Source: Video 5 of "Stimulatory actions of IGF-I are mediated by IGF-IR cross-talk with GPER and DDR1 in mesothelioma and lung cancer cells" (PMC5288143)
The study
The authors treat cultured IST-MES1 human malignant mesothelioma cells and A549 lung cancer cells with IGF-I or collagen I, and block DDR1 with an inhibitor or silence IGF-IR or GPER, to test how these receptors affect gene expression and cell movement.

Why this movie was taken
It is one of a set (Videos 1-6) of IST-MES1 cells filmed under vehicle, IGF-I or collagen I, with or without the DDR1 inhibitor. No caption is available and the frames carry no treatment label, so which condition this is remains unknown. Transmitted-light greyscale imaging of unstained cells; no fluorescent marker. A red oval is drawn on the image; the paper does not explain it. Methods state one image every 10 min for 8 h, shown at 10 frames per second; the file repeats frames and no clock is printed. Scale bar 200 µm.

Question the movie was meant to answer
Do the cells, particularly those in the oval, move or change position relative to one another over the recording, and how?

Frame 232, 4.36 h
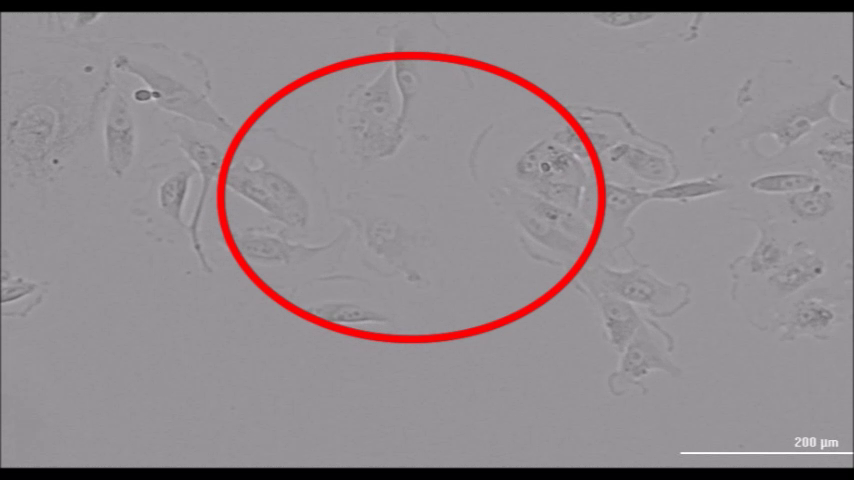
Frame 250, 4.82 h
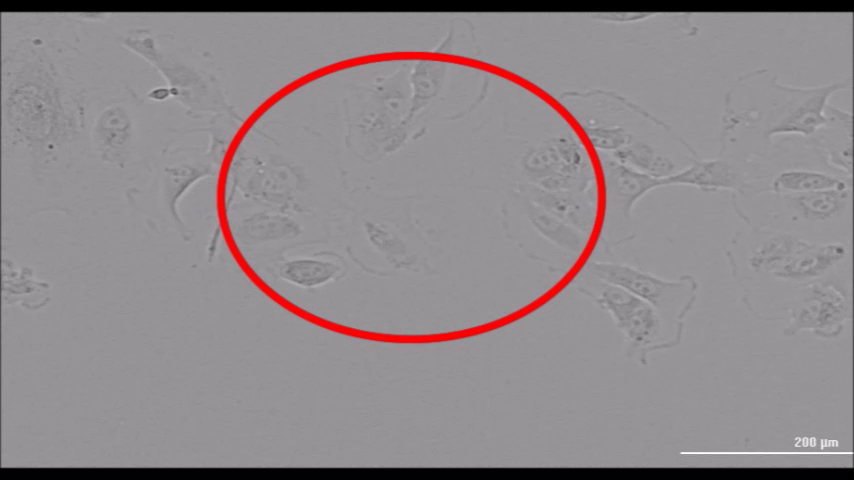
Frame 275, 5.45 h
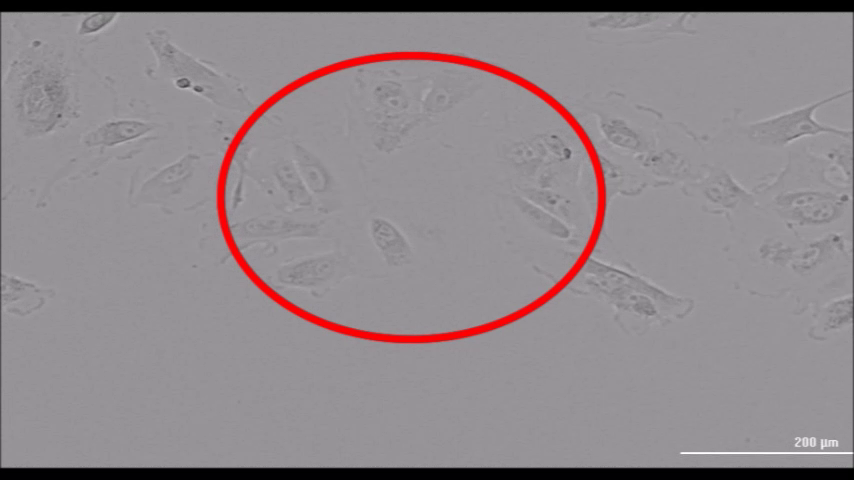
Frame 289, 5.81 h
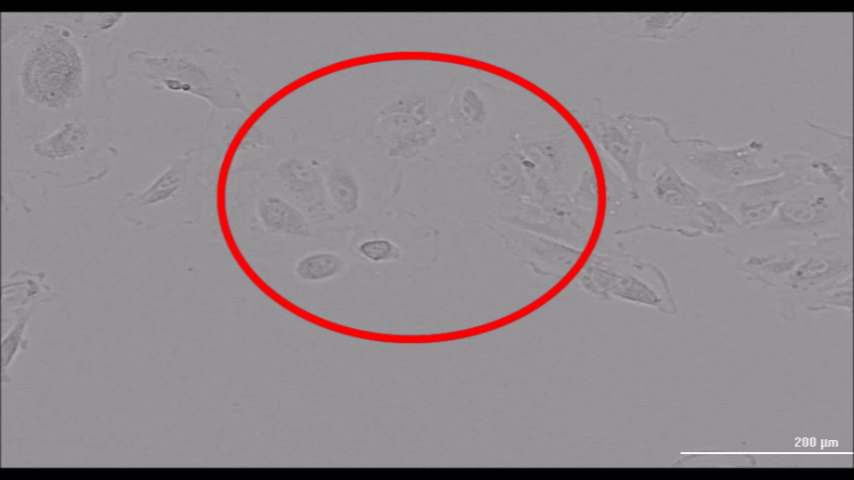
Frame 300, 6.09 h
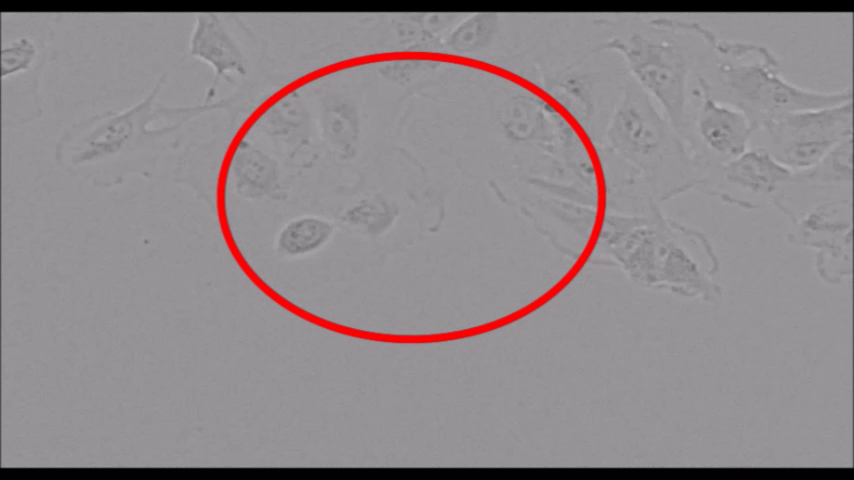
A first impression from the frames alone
Two opposing lamellae meet at a point, then both collapse: a candidate single contact-inhibition event. Seen: between about 4.56 and 5.02 h the right-hand group extends a long arc of thin membrane outward while a straight, nearly upright edge belonging to the far-right cell stands opposite it. At 5.25 h the two edges converge on one point in a V. By 5.45 h only fragments remain and the far-right cell's margin has pulled back; by 5.71 h that cell is a taut, tailed spindle. Known: in other cell types, contact inhibition of locomotion produces contact, local collapse and repolarization. Inference: the collision may have triggered both collapses; coincident spontaneous retraction is the main alternative, since many lamellae here retract without contact. The notes do not describe the meeting.

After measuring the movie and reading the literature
Cell edges meet, then one cell moves closer
In one event in an IGF-I movie of mesothelioma cells, two thin cell edges come together and later vanish across an apparent time skip, but the one cell that could be followed then moves towards its neighbours rather than away, so the event does not look like contact repulsion.

What is missing comes first. Whether lamellae collapse more often after contact than without it could not be tested: only one meeting was scorable, none in selected frames of five other movies, and the moment of collapse was not recorded. Cause is therefore untested.

The movie is the IGF-I condition (title card). One meeting is real at the available resolution. The right-hand group pushes out a long membrane arc while the far-right cell advances an upright edge. Their tips lie within about 4 um of each other in four distinct images, frames 260-271 (by eye). Corrected for drift, the upright edge still advanced about 6 um during that time, so it was not withdrawing beforehand. Touching or overlap cannot be told.

Between frames 271 and 275 the whole field changes, including cells far from the contact: similarity there drops to 0.52, against 0.64-0.91 in earlier single steps and about 0.53 for a four-image lag. Images may be missing, or sampling became coarser, or motion faster. Printed hours are nominal, since the file holds 88 distinct images and not about 49. The apparent synchrony and suddenness carry little weight.

After the jump, the far-right cell's broad lamella is gone and its visible front lies up to 26 um back for one image; this favours the first reader. But within one image its tip is back at the meeting point, and its nucleus moves about 47 um towards the group by frame 289. The left arc survives as fragments and a new one is extended. Contact inhibition ends in repolarization and departure. In the one partner tracked, the cell approached instead.

One measurement tells against calling this simple forward migration: the nucleus was stationary until the meeting and advanced only afterwards. Contact followed by pull-in is thus a serious rival, and stable joining after collision is known in premigratory neural crest. The contact-free comparisons are two examples, each imperfect, since the pair touch each other and the left cell keeps a fibre; a third lone cell never collapsed. The stationary reference neighbour is judged by eye, because tracking failed after the jump.

The source text, searched for collision and contact terms, does not describe the event, and Figure 9 shows Boyden chamber counts. Overall: 1 of 1 meeting confirmed, full collapse of both edges not confirmed, contact inhibition not supported, and nothing new established.

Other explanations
1) Contact inhibition of locomotion (about 12%). For: apposition precedes loss of the edge, the front is withdrawn for one image (f275), and tension build-up and release after lamella contact is known in hemocytes. Against: that response ends in repolarization and departure; here the cell approaches, and the left arc persists and regrows. A brief abortive response inside the time skip is not excluded.
2) Contact, adhesion and pull-in (about 23%). For: the nucleus is static at x=800-804 until f271 and advances only after the meeting; by f289-293 the cells lie side by side. Against: no junction is visible; the cell already had a broad front to the left and a tail to the right; the view shift at f296->300 hides the outcome.
3) Focus or contrast loss hiding thin edges (about 5%). For: edges are only a few grey levels deep. Against: the cell outline itself becomes a dense spindle.

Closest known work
Nearest opened: PMC4398973 (passages), hemocyte contact inhibition. Same: opposed lamellae meet, then lamella is lost. Differs: there both partners retract synchronously, 2-3 times faster than free retraction, and separate; here the tracked cell approaches and speed is unmeasurable.
PMC4761371 (passages): review defining four stages; the last two, repolarize and leave, are absent here.
PMC4552721 (passages): neural crest; nearly 80% of migratory collisions separate, only 40% of premigratory ones do, most of those forming stable contacts with nuclei close together. So joining after collision is also known.
Not opened (abstracts): PMC5988567, PMC6863396, PMC10724141.
Left as new: nothing established; only that one such event is seen in IST-MES1 cells under IGF-I. Two searches naming mesothelioma or mesothelial cells returned no collision study.

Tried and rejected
Fixed-band edge track replaced by row-wise, drift-corrected track. Automatic upper-margin read jumped between edges; dropped. Template tracking of the binucleate reference failed after f271. Bottom lone cell as a contact-free collapse: its lamella moves and narrows but never collapses, so it speaks against collapse being universal without contact. Plain frame differences did not reveal the skip (2.11 at f275, within 1.4-2.5) because of field jitter; block matching did. After f275 similarity stays lower in general, so coarser sampling or faster motion, not only a single gap, is possible. An earlier approach of margins at the same place (f196-f206) was viewed but cell ownership is too ambiguous to score.

